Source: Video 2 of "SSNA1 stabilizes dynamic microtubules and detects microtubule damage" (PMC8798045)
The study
The authors mix purified proteins in flow chambers, with no cells, and use TIRF microscopy to test how human SSNA1 acts on the ends and lattices of microtubules.

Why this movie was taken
It images fluorescent SSNA1 together with dynamic microtubules. Short stabilised microtubule seeds (made with GMPCPP, a slowly hydrolysed GTP analogue) are fixed to the coverslip and act as templates for growth from free tubulin. The solution holds 9 µM tubulin (bovine brain, part labelled with Alexa 647) and 5 µM human SSNA1 labelled with Alexa 488 (about 7% labelled according to the matching figure). Four panels show the same field: Tubulin (top left), SSNA1 (top right), Seeds (bottom left), all in grey, and Merge (bottom right) with tubulin magenta, SSNA1 cyan and seeds red. Per the methods, one frame every 5 s for 60 min, at 35°C. The clock is min:s and appears to return to 00:00 at 60 min. Scale bar 10 µm.

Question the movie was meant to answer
Where is SSNA1 found relative to the seeds and any microtubule extensions, and does its distribution, or the behaviour of the microtubules, change over time?

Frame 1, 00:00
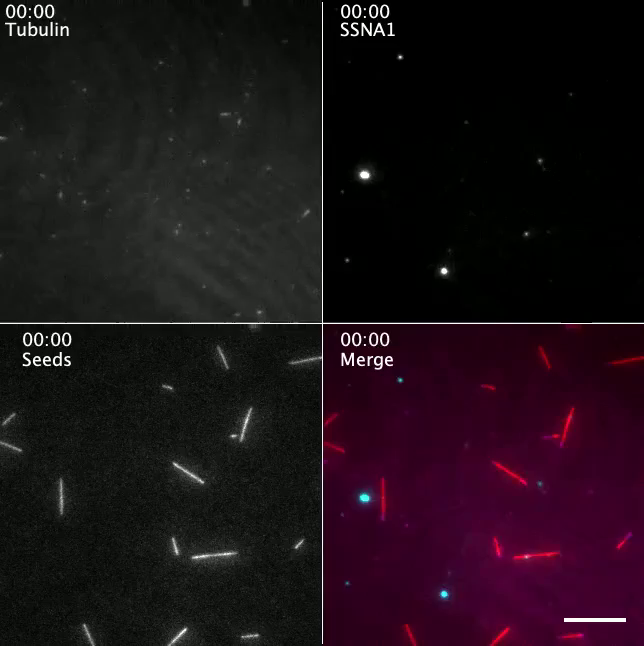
Purified tubulin and SSNA1 are meeting here without cells. GMPCPP seeds, held on the glass, give αβ-tubulin dimers a template, so growth can start without the slow step of nucleation. Added dimers carry GTP and hydrolyse it after joining the lattice. While a GTP-rich cap covers the end, the microtubule grows; when the cap is lost, the GDP lattice behind it depolymerises quickly back to the stable seed. The plus end usually grows faster than the minus end. SSNA1 is a small coiled-coil protein known from other work to self-assemble into fibrils and to sit at centrosomes, basal bodies and the midbody (PMC12350680). The experiment asks whether it prefers seed, new lattice or growing end, and whether its arrival alters growth and shrinkage.

Growth has only just begun: most seeds lack a clear extension, but a few carry short tubulin stubs at one end, such as the small seed beside a long one, whose stub is already nearly 2 µm. Free tubulin gives the diffuse haze; SSNA1 gives none yet. SSNA1 appears as scattered puncta, the two brightest off the microtubules and probably aggregates. Fainter spots overlap the upright and horizontal seeds, and a barely detectable one sits on the tubulin stub below the vertical seed; chance overlap is possible. With about 7% labelled, sparse binding could go undetected.

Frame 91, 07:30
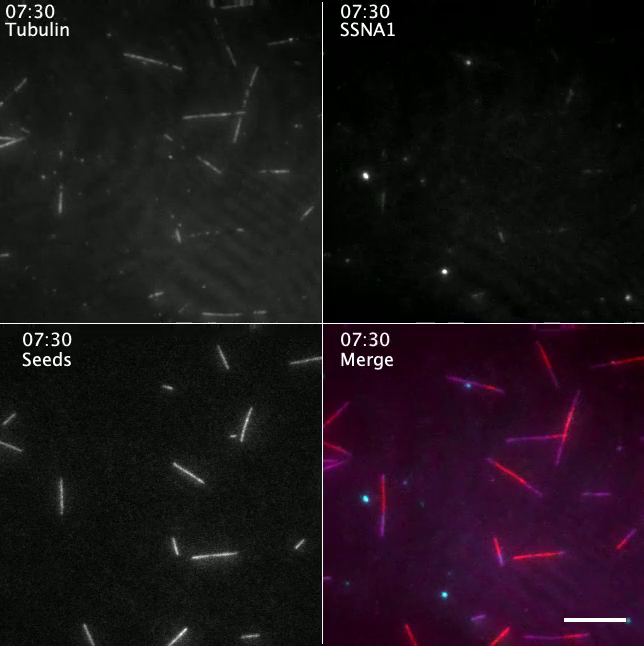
Tubulin has now extended most seeds. Growth is polarised: the short seed beside the long one carries one extension that has lengthened from about 2 to 8 µm (near 0.9 µm/min at first, about 0.6 now), and another short seed has a long arm on one side and a short one on the other, probably its plus and minus ends. No long extension collapses to its seed, but bare tips are not fully stable: the upright seed's lower arm loses about 0.7 µm within 10 s near 07:20, probably a brief catastrophe with prompt rescue. A few microtubules lack a visible seed, so they either nucleated in solution and landed or nucleated on the glass.

SSNA1 marks short, slow stubs early. It rises above background on the lower stub of the vertical seed within the first minute, while that stub is hardly growing, on the lower stub of the small tilted seed by about 01:20, and on a seedless microtubule by about 03:00. Another streak lies along the upright seed itself, where a spot was present at the start; a second filament beside the seed is possible. The longest, fastest-growing extension carries little, so fresh tubulin alone does not guarantee visible binding. SSNA1's background also rises, so some of the delay may be protein still reaching the surface. No persistent tip-tracking spot is evident.

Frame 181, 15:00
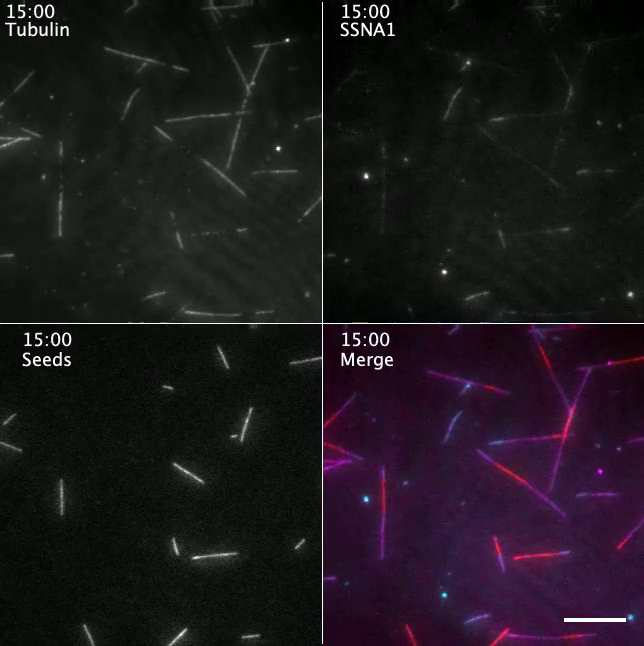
SSNA1 now joins the growing end of the longest extension. From about 08:30–09:00 it appears on the outermost micrometre or two of the short seed's long arm, and from there its front advances with the tubulin tip, no more than about a minute behind, while the faster-built lattice nearer the seed stays dim. SSNA1 is therefore loading at or just behind this end, not only onto old lattice. The arm had already slowed to about 0.5 µm/min as the coat appeared and gains only 3 µm in this interval (0.4 µm/min), so either SSNA1 hinders tubulin addition or slow growth lets it assemble. Sparsely coated arms of the diagonal and upright seeds add about 4–5 µm. Yet the upright seed's upper arm stops near 11:40, on meeting another extension, with only faint SSNA1.

A seedless microtubule lands from solution at about 09:20, straight and already coated. It pivots on the glass and bends into an arc only by about 15:00, so coating comes before curvature here. A second short one extends from an SSNA1 punctum already held there, perhaps by local nucleation.

No followed extension collapses. Lightly coated tips still lose up to about 1 µm and recover, as on the upright seed's lower arm near 10:40. In the authors' tubulin-only chamber at the same tubulin concentration, extensions shorten continually.

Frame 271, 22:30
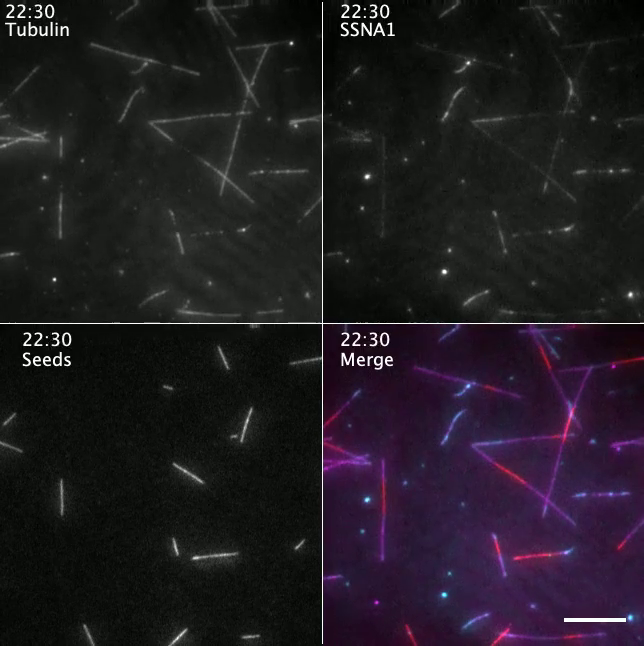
SSNA1 now begins coated stretches at two more growing ends. The upright seed's lower arm pauses around its crossing with the diagonal seed's extension from about 16:00; a discrete SSNA1 patch then appears just past the crossing at about 21:20 and lengthens with the tip. The arm of the diagonal seed that points toward the curved seedless microtubule gains a coat near its tip at about 22:00 in the same way. The short seed's long arm adds nearly 3 µm (about 0.4 µm/min) with its coat keeping pace. SSNA1 therefore does not block tubulin addition outright, and stretches tend to start near slow or paused ends and extend with them. A dense coat is not needed for stalling: the vertical seed's lower arm has stood still since about 15:00 with only faint SSNA1.

The curved and straight seedless microtubules carry brighter SSNA1 in distinct patches, where bound molecules may recruit more. SSNA1 also strengthens at the slightly bent tip of one stub and on a filament beside the upright seed.

Some SSNA1 aggregates off the microtubules now collect tubulin: at one, tubulin signal more than doubles while SSNA1 rises far less, so bleed-through is an unlikely cause and SSNA1 probably binds free tubulin or short polymer.

Faint SSNA1 spans several seeds, so any exclusion is incomplete. Still no followed extension collapses.

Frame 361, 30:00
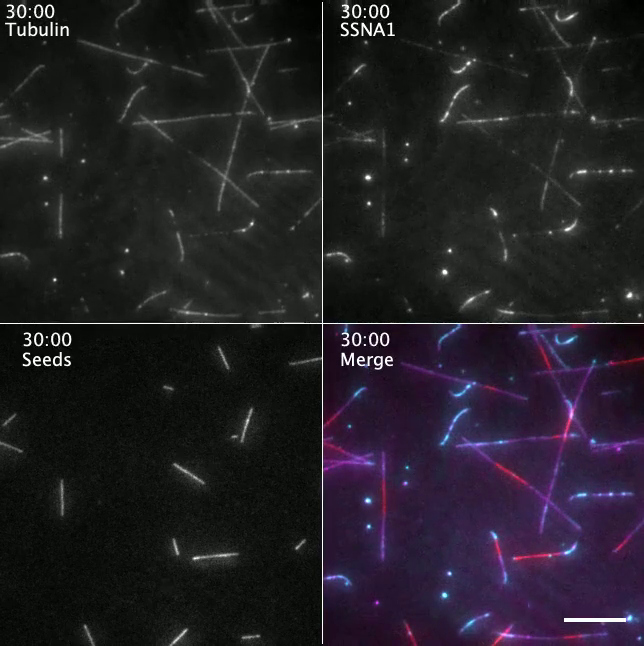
SSNA1-rich ends now grow curved while sparsely coated lattice grows straight. The stub on the long horizontal seed hooks, the straight seedless microtubule adds a bent end, and the short microtubule beside a punctum becomes a crescent. These bends lie mainly in newly added lattice. SSNA1 may impose curvature, perhaps by assembling on one side, or favour open or incomplete tubes that naturally curl; which comes first is not resolved at these ends.

A U-shaped, well-coated microtubule several µm long comes into view between about 26:30 and 27:00, where a short SSNA1-bearing segment had been held for several minutes. Most of it probably hung above the glass and then settled, so its sudden appearance is weak evidence for local nucleation.

Tubulin still extends the long arm of the short seed by about 2.5 µm (0.3–0.4 µm/min). The upright seed's lower arm slows to about the same rate as its new SSNA1 stretch extends with the tip; this stretch is still straight. The lower arm of the vertical seed, stalled since about 15:00, gains SSNA1 patches only from about 24:00, long after it stopped. Visible coating therefore does not predict growth rate alone. No followed extension collapses.

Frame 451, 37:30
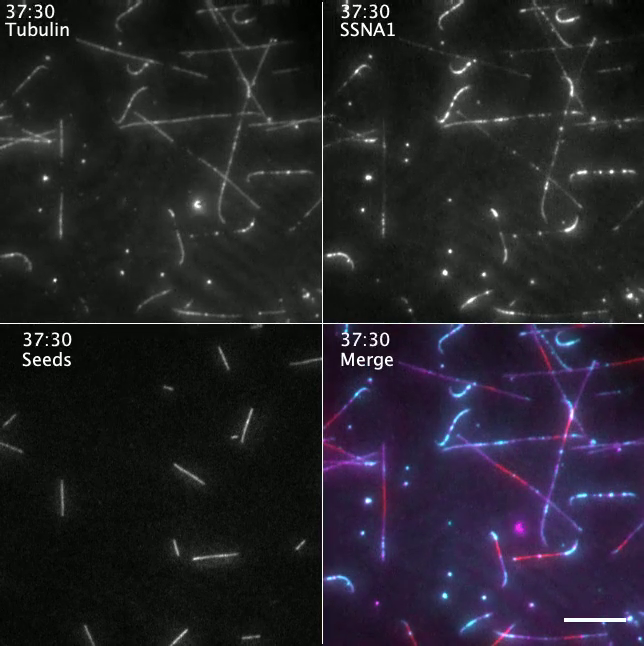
SSNA1 keeps building up on lattice and ends, and a formerly straight microtubule now begins to curve. The upright seed's lower arm, which has carried SSNA1 at its growing end since about 21:20, adds about 2 µm as a smooth bend. Coating preceded curvature by more than ten minutes, which fits SSNA1 causing or stabilising the bend. However, the bend is only moderately coated and the brightest patch lies about 6 µm behind it, so local SSNA1 density alone does not set where the lattice turns.

Coating and speed do not map simply. The sparsely coated extension from the edge seed near the upright seed's upper arm gains about 4 µm (near 0.55 µm/min), but a microtubule entering the field beside the upright seed grows almost as fast with SSNA1 close behind its tip. The well-coated long arm of the short seed makes about 0.3 µm/min. On the vertical seed's stalled lower arm, patches that began earlier brighten strongly, so loading continues without growth.

Patches on the seedless microtubules brighten in place, suggesting local cooperative assembly. SSNA1 on already-built lattice rises by roughly 45% in this interval, while seeds remain weakly marked. No followed extension collapses.

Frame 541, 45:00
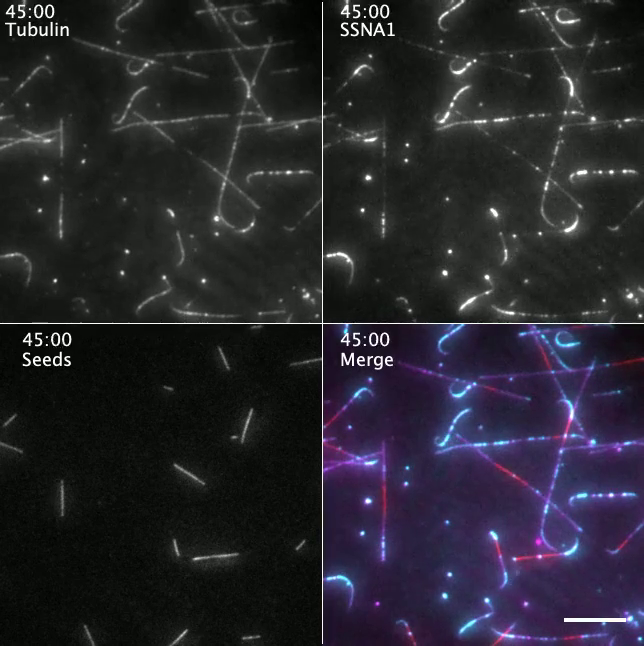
SSNA1-bearing ends keep curling as tubulin is added. The upright seed's lower arm gains roughly 3 µm (about 0.4–0.5 µm/min) as a moderately coated arc, until it nears the hooked stub of the horizontal seed. A tubulin aggregate settles against this bend only after it had begun, so it probably did not cause it. The crescent and the U-shaped microtubule close toward rings, the curved seedless one hooks at its lower end, and a heavily coated filament beside the upright seed curls away from it. Continued turning in the same sense suggests curvature built into the lattice, perhaps by SSNA1 assembled on one side or by incomplete tubes.

Fast growth now ends at several tips. The sparsely coated extension from the edge seed stays straight, gains about 3–4 µm and then stops at about 43:00–44:00 with little SSNA1. The microtubule entering beside the upright seed stops at about 39:00 on reaching that seed's lower arm, so obstruction also counts. The short seed's well-coated arm slows to about 1 µm in total, and both arms of the diagonal seed, now moderately coated, barely advance. Stalling therefore occurs with and without a conspicuous coat.

SSNA1 patches stay in place, suggesting little sliding, and no followed extension collapses.

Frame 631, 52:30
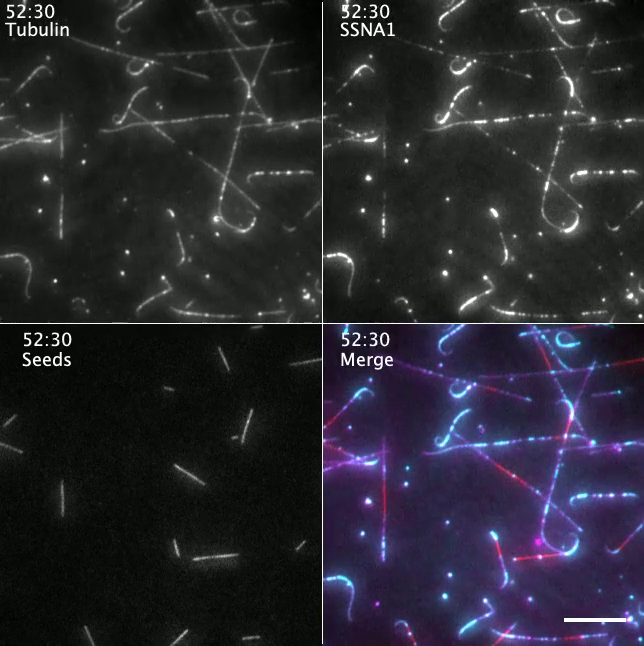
Tubulin addition stays low at most ends, and SSNA1 gain slows while its established patches persist. Growth and coating separate further. The short seed's well-coated arm, which had slowed to about 1 µm in the last interval, adds roughly 2 µm (near 0.3 µm/min), and its newest lattice carries only about half the SSNA1 of the older stretch. The coat therefore does not permanently block its tip, and loading now trails tubulin addition, unlike the stretch where the two advanced together.

The sparsely coated extension from the edge seed remains stalled near the diagonally placed short-seed microtubule, with its end still lightly coated. Obstruction, loss of active tubulin or end defects could hold it without a dense coat. On the vertical seed's stalled lower arm SSNA1 still brightens by about 20%, so loading does not need growth.

The curved seedless microtubule at the left edge gains about 2 µm in a straighter direction, so curling need not continue indefinitely. Elsewhere it does continue: the U-shaped microtubule closes on itself, and a thin, weakly coated curl extends inward from the hooked stub of the horizontal seed, which the upright seed's arc has now joined. No followed extension collapses, consistent with stabilisation.

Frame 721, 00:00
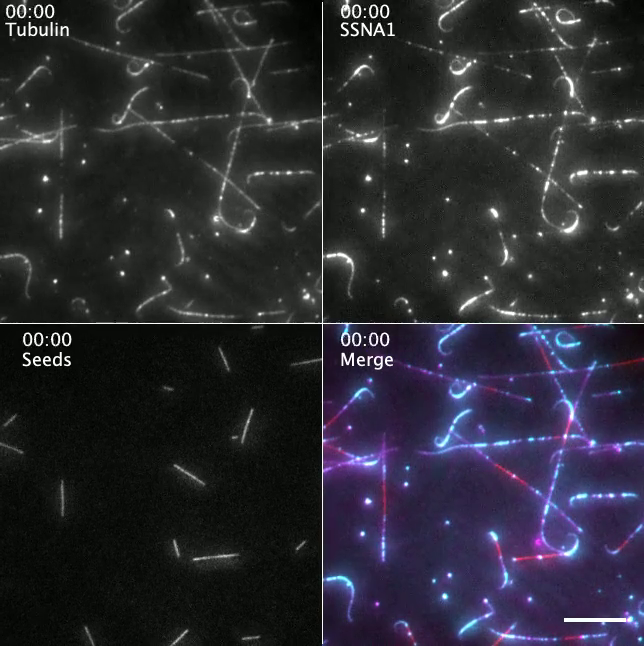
By 60 min, shown as 00:00 after the clock rolls over, the tubulin and SSNA1 system is close to a plateau. Some weakly coated tips still grow. The short seed's well-coated arm adds about 1 µm, again with only faint SSNA1 on its newest lattice, and an extension at the left edge advances roughly 1.5–2 µm past the vertical microtubule. The thin curl at the hooked stub of the horizontal seed turns slightly further inward, so curvature persists in its newest tubulin.

A faint, curved process becomes clear on the far side of the upright seed's lower arm, opposite the microtubule that had stopped there since about 39:00. The simplest reading is that this tip has grown past the arm and is bending, with faint SSNA1 along it. Lattice-sharing branching has been reported when SSNA1 and tubulin co-polymerise (PMC12350680), but it is not shown here.

SSNA1 patches hold their positions, with a gain per length of lattice of only about 5–10%. Over the hour, SSNA1 favoured extensions over seeds, began several stretches at slow or paused ends, advanced with those tips, and later filled in older lattice and marked many curved regions. No followed extension collapsed, which fits stabilisation, but the movie alone cannot establish that SSNA1 caused it.

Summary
Tubulin adds to stabilised GMPCPP seeds, and SSNA1 gradually coats the lattice it builds. At 00:00, tubulin forms only small stubs and SSNA1 is mostly scattered puncta. SSNA1 marks a few slow stubs within the first one to two minutes, while the longest arm, growing at up to 0.9 µm/min, stays dark. From about 09:00 on that arm, and from about 21:20–22:00 on two others, SSNA1 stretches begin near slow or paused ends and advance with the tip, no more than about a minute behind. Older lattice fills in later, as patches.

Between 22:30 and 45:00 the patches brighten in place and several SSNA1-rich ends grow curved, forming hooks, near-rings and a wide arc. Many sparsely coated extensions stay straight. By 45:00 most ends have slowed or stopped, and from 45:00 to 60 min SSNA1 gains little per length of lattice.

No followed extension collapses. Short losses of up to about 1 µm with prompt regrowth occur on lightly coated tips, clearest before about 11:00. Low labelling could hide early sparse binding, and a rising SSNA1 background means that timing partly reflects its arrival at the surface.

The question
The movie answers much of it. SSNA1 favours extensions and seedless microtubules over seeds: at 30:00, 45:00 and 60 min, seed lattice is mostly faint while neighbouring lattice is bright. This is a preference, not an inability, because in the authors' separate movie SSNA1 coats GMPCPP microtubules when they are the only lattice. Its distribution changes from puncta, to stretches at some ends, to strong, patchy coating by 45:00. It is not a general tip tracker, since fast tips stay nearly bare.

Microtubule behaviour also changes: growth slows, ends curve and no collapse is seen. This chamber has no tubulin-only control, but the authors' paired movie does: at the same 9 µM tubulin, extensions shorten about as much as they grow and stay straight, whereas with 5 µM SSNA1 shrinkage nearly disappears and curved microtubules accumulate. That supports SSNA1 as the cause of stability. Slowing is less clear, because some sparsely coated ends stall, often at crossings, and some coated ends keep growing.

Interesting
1. SSNA1-rich ends curl (30:00–45:00). SSNA1 may assemble on one side, or favour incomplete tubes that curl. Coating came first in two cases: a seedless microtubule landed straight and coated at about 09:20 and later bent, and the upright seed's lower arm was coated for more than ten minutes before curving. The U-shaped one was already curved when seen. Cryo-electron tomography could show whether the tubes are open or coated on one side.

2. SSNA1 patches brighten in place and persist, even on a stalled arm. Bound molecules may recruit more, or lattice defects may seed assembly. Off-microtubule SSNA1 aggregates also collect tubulin over the hour: at two of the brightest, tubulin signal rises while SSNA1 falls, so SSNA1 probably binds free tubulin or short polymer. Photobleaching, single-molecule imaging and assembly-deficient mutants could test this.

3. Stretches start at slow or paused ends and then move with them. In the authors' wash-in movie, SSNA1 added to pre-grown extensions also brightens first near the ends, so lattice age alone does not explain loading. A slow-growth end structure might. At 52:30–60 min one tip grows ahead of its coat, so the coupling can be lost. Polarity-marked seeds and varied tubulin concentrations would separate end identity from growth rate.

